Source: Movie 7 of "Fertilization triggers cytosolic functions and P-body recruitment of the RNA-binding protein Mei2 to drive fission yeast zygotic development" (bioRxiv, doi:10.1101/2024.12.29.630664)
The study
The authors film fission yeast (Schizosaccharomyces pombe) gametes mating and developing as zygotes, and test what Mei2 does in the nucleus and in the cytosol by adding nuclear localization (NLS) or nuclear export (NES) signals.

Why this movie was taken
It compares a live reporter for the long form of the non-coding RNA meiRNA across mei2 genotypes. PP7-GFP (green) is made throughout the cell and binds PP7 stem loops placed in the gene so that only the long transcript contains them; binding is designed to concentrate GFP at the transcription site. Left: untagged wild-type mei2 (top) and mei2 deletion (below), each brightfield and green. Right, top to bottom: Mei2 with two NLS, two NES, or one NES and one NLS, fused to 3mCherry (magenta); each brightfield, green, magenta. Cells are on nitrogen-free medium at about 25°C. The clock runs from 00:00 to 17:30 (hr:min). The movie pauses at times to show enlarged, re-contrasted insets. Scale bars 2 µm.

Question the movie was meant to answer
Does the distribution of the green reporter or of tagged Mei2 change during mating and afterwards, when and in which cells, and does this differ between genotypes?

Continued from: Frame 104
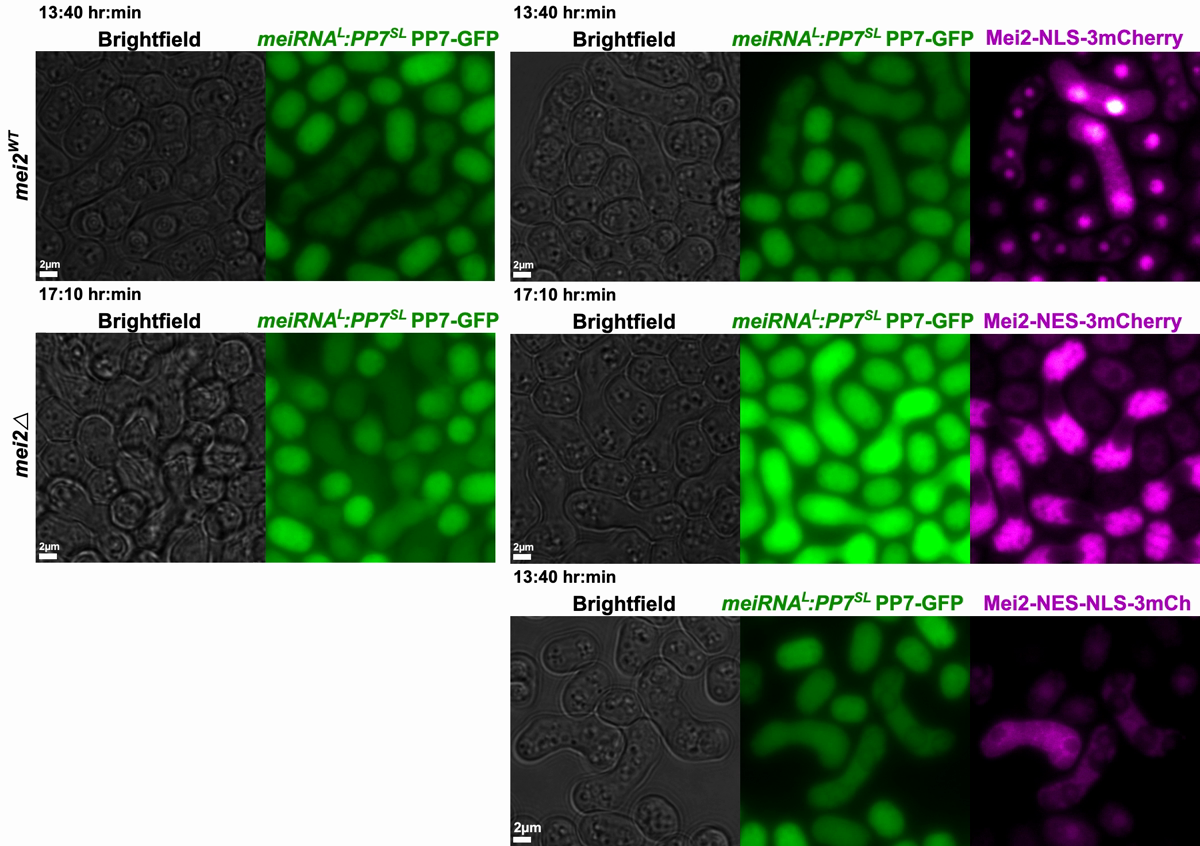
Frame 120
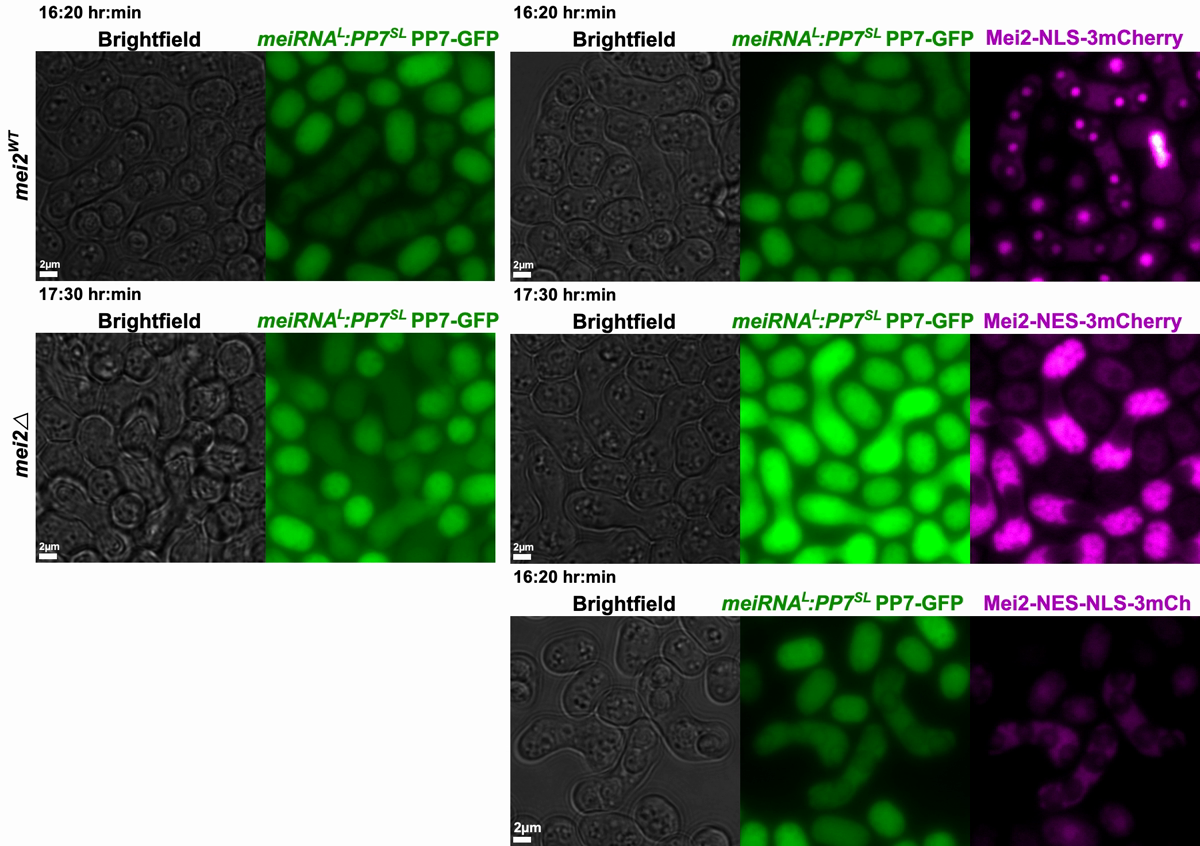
Zygotes in which Mei2 reaches the nucleus are finishing meiosis, and their Mei2 falls as they do. In the third Mei2-NLS zygote, the two masses become four small nuclei at 13:50 to 14:00, and diffuse Mei2 halves by 14:10. The younger zygote's paired masses reach opposite ends by 13:50 and give four nuclei at 14:40 to 14:50. Its diffuse Mei2 drops by about 40% in that same ten-minute step, while unmated nuclei stay bright. Removal thus coincides with the second division, probably by degradation rather than bleaching. A late-mating pair brings its nuclei together at 14:10 and merges them by about 14:40, with Mei2 in its cytosol from the start. The merged nucleus then elongates and, by 16:20, shifts along the zygote, apparently in horsetail stage; whether it has a PP7-GFP focus is not resolved.

The third Mei2-NES-NLS zygote shows bright spots by 14:50 and loses about two thirds of its Mei2 between 14:30 and 15:10, then develops rounded dark areas, a third instance of late loss. Lobed PP7-GFP there and in wild-type zygotes fits spore formation.

The Mei2-NES and deletion recordings end at 17:30, with no focus evident; NES zygotes still retain cytosolic Mei2 and undivided dark nuclei.

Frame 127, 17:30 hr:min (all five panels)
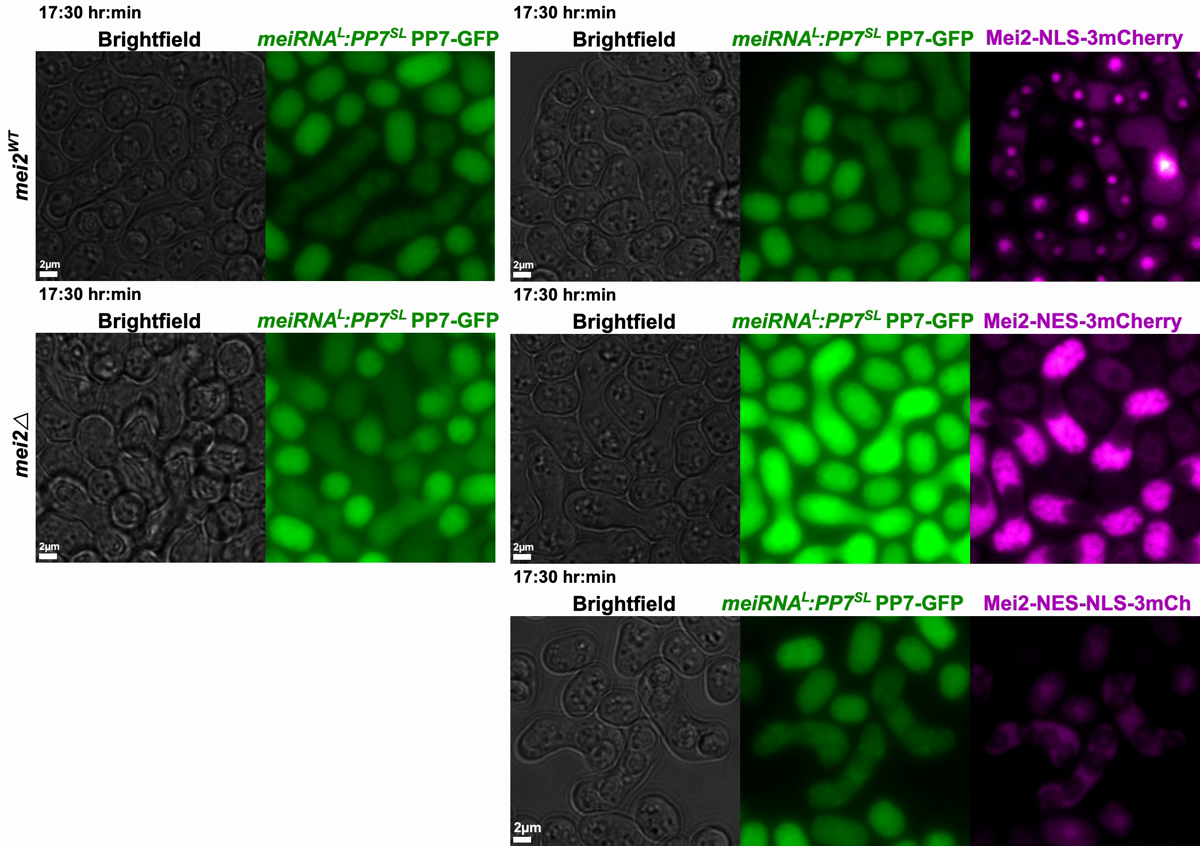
The last-mated Mei2-NLS zygote is in horsetail stage: its merged nucleus is pulled back and forth, changing shape and reversing direction within 10 to 20 minutes, and narrows to a trailing point at 17:10. This movement is known to help homologous chromosomes pair. By 17:30 the nucleus is rounder and near the middle, perhaps ending that stage, although a brief pause between sweeps could look the same. Mei2 also becomes more evident in this zygote's cytosol while its nuclear signal weakens somewhat, so some may be leaving the nucleus or being newly made.

Older Mei2-NLS zygotes keep four small nuclei. In Mei2-NES-NLS zygotes, rounded bodies are now clearer in brightfield, strengthening the case for spores. Wild-type zygotes change little.

Over the whole movie, foci appeared only in wild-type, Mei2-NLS and Mei2-NES-NLS mating cells or zygotes. Mei2 abundant only in the cytosol did not suffice, so long meiRNA probably needs nuclear Mei2 to accumulate at its gene. The movie cannot separate more transcription from better retention.

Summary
Starved gametes fuse, and Mei2 with nuclear access helps hold long meiRNA at its gene as the zygote enters meiosis. At the start PP7-GFP was diffuse everywhere, while the signals had already placed Mei2-NLS in nuclei and Mei2-NES in the cytosol. A focus appeared in a wild-type mating pair by 02:20, in a Mei2-NLS zygote at 04:30 after its nuclei merged, in another pair at 08:30 before they merged, and in Mei2-NES-NLS zygotes at 06:30, 08:00 and 11:20. In the tagged strains, each focus matched a Mei2 dot. Mei2-NLS nuclei moved as in horsetail stage and divided twice, about an hour apart, giving four nuclei by 08:10, 10:20, 14:00 and 14:50. Mei2-NES-NLS left most of the nucleus, re-entered it after meiosis I, then showed four spots. Mei2 fell as the second division occurred or soon after, in both strains, and spores formed. Mei2-NES zygotes fused nuclei in several pairs and accumulated cytosolic Mei2, but showed no division or focus by 17:30. The deletion also showed no focus; one of its zygotes septated at its neck at about 15:40.

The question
Yes, both distributions change, in mating cells and zygotes, and genotype matters. PP7-GFP foci appear from mating to early meiosis with wild-type Mei2, Mei2-NLS (04:30, 08:00, 08:30) and Mei2-NES-NLS, but none is shown with Mei2-NES or the deletion. Mei2-NLS goes from single nuclei to merged and then four nuclei, with cytosolic signal added from fusion onward; Mei2-NES-NLS spreads through zygotes, then falls; Mei2-NES rises in the cytosol.

The movie answers this partly. The pattern is consistent, but foci are few, chosen for enlargement and hardly stand out without it. Diffuse PP7-GFP also rises in NES zygotes, which would mask weak foci. Untagged wild-type Mei2 cannot be seen, deletion cells crowd and shift, and reduced transcription cannot be told from poor retention.

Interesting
Mei2-NES zygotes keep a concave waist: in one, the neck stayed near 60% of lobe width from 03:30 to 17:30, against about 80% in a Mei2-NLS zygote. In other work zygotes lacking Mei2 do expand the fusion neck but never sporulate (PMC7815208), so the later straightening, not opening itself, may need the meiotic programme. I am fairly sure of the difference, less of its cause. Measure neck width from fusion in several zygotes, including ones blocked in meiosis by other mutations.

Mei2 falls around meiosis II but persists in stalled Mei2-NES zygotes. Its removal may depend on meiotic progress; alternatively, a cytosolic form may escape degradation. The loss from the cytosol of Mei2-NES-NLS zygotes favours the first. I am moderately sure. Inhibit the proteasome, or arrest Mei2-NES-NLS zygotes before meiosis I, and track Mei2 alongside a division marker.

Mei2-NLS appears in zygote cytosol from fusion (02:30), before it becomes abundant, and climbs until meiosis despite two NLS. Simple saturation of import fits the early signal poorly. In another movie of this study, Mei2-NLS moves to the cytosol on fusion but stays mainly nuclear without mei3, so Mei3 probably drives release, directly or through Pat1. The signal is clear; the mechanism is a guess. Measure confocal nuclear-to-cytosolic ratios from fusion with and without Mei3, and photobleach the nucleus to separate export from new synthesis.

